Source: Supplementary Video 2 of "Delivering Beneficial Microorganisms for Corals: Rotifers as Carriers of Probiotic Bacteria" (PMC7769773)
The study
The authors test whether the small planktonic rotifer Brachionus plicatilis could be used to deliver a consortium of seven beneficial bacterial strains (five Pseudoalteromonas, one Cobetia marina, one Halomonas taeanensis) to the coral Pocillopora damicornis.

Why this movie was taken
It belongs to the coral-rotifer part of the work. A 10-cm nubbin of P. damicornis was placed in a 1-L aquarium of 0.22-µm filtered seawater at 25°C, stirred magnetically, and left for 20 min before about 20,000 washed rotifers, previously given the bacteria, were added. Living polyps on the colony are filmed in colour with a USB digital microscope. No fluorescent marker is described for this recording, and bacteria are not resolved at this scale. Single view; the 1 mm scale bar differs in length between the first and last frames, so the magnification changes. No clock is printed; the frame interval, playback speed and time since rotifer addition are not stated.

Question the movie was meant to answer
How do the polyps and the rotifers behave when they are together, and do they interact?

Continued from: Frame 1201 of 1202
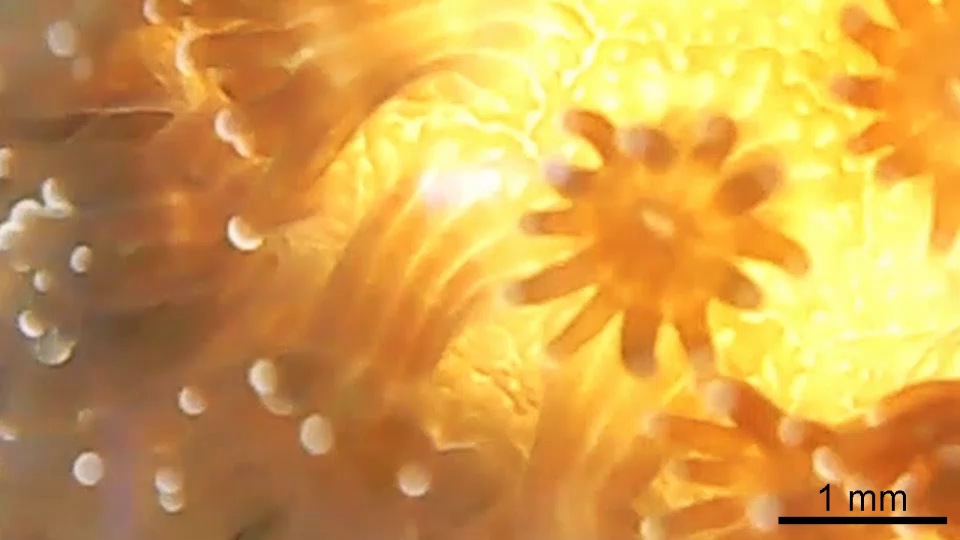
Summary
*Pocillopora* polyps are fluid-filled hydrostats that open a tentacle crown to catch plankton, and muscle contraction bends them. Throughout, most polyps stay expanded with narrow mouths (frames 1–1201). Two polyps fold locally. The first curls its upper tentacles from about frame 190, swings its crown upright by 205 and closes into a cup by 298. The close-up from frame 301 replays this at the same speed: a marked swimmer, probably a rotifer, slows over the crown by frame 451, and the marker stops near the mouth about 18 frames before the fold. In the later wide view, the first polyp keeps its tips bunched through frames 565–778. The second polyp, at the opposite edge, curls its tentacles from about frame 671, tips its crown by about 694 and gathers further by 778. Its half-speed replay shows a swimmer over the crown by frame 931, resting beside the mouth by about 975, the fold starting near 1000 and tips clumped at 1201. Probably, nematocysts or mucus hold the prey, then the nerve net drives tentacle flexion and one-sided column contraction. Real times are unknown.

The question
The movie answers this partly. Polyps and probable rotifers do seem to interact: in two encounters, each shown twice, a swimmer reaches an open crown, slows near the mouth, and the polyp then folds its tentacles inward. The columns do not retract into the skeleton and neighbours stay open, which suits feeding better than defence. The swimmers are 0.1–0.2 mm bodies that can be followed for much of their paths, also in the unmarked clips. The second one rests about 0.14 mm from the mouth slit before the fold; the first is lost against the tissue, so its stop relies on the authors' arrow. Contact, stinging and swallowing are not visible, and both mouths are hidden by the folds. With two selected encounters and no rotifer-free control, capture is likely but ingestion and bacterial delivery are not shown.

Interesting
1. Both polyps stay still while the swimmer crosses the crown, and fold only after it has stopped near the mouth. A larger, blurred body passing over the second mouth (about frames 960–970) brought no immediate fold. Contact, or a swimmer held in place, may be needed, or the oral disc may be the main trigger zone. Confidence is low to moderate. Touching tentacles and oral disc separately with live rotifers, inert beads or prey extract would test this.

2. Both folds have the same order: a few tentacles curl first, the crown then swings, and slower gathering follows. This could be a shared motor programme: local tentacle flexion, quick column contraction, then sustained flexion. I am fairly sure of the pattern, but not of its control. High-speed filming of many captures, with nerve-blocking drugs, could test it.

3. Folding stays within one polyp, even beside close neighbours, and the first polyp's tips remain bunched for over 200 frames. Feeding signals may not cross the coenosarc, and handling may be long, although bunching could be rest. Locality is clear for these two events. Fluorescently labelled rotifers, followed by gut imaging of the folder and its neighbours, would test ingestion and sharing.

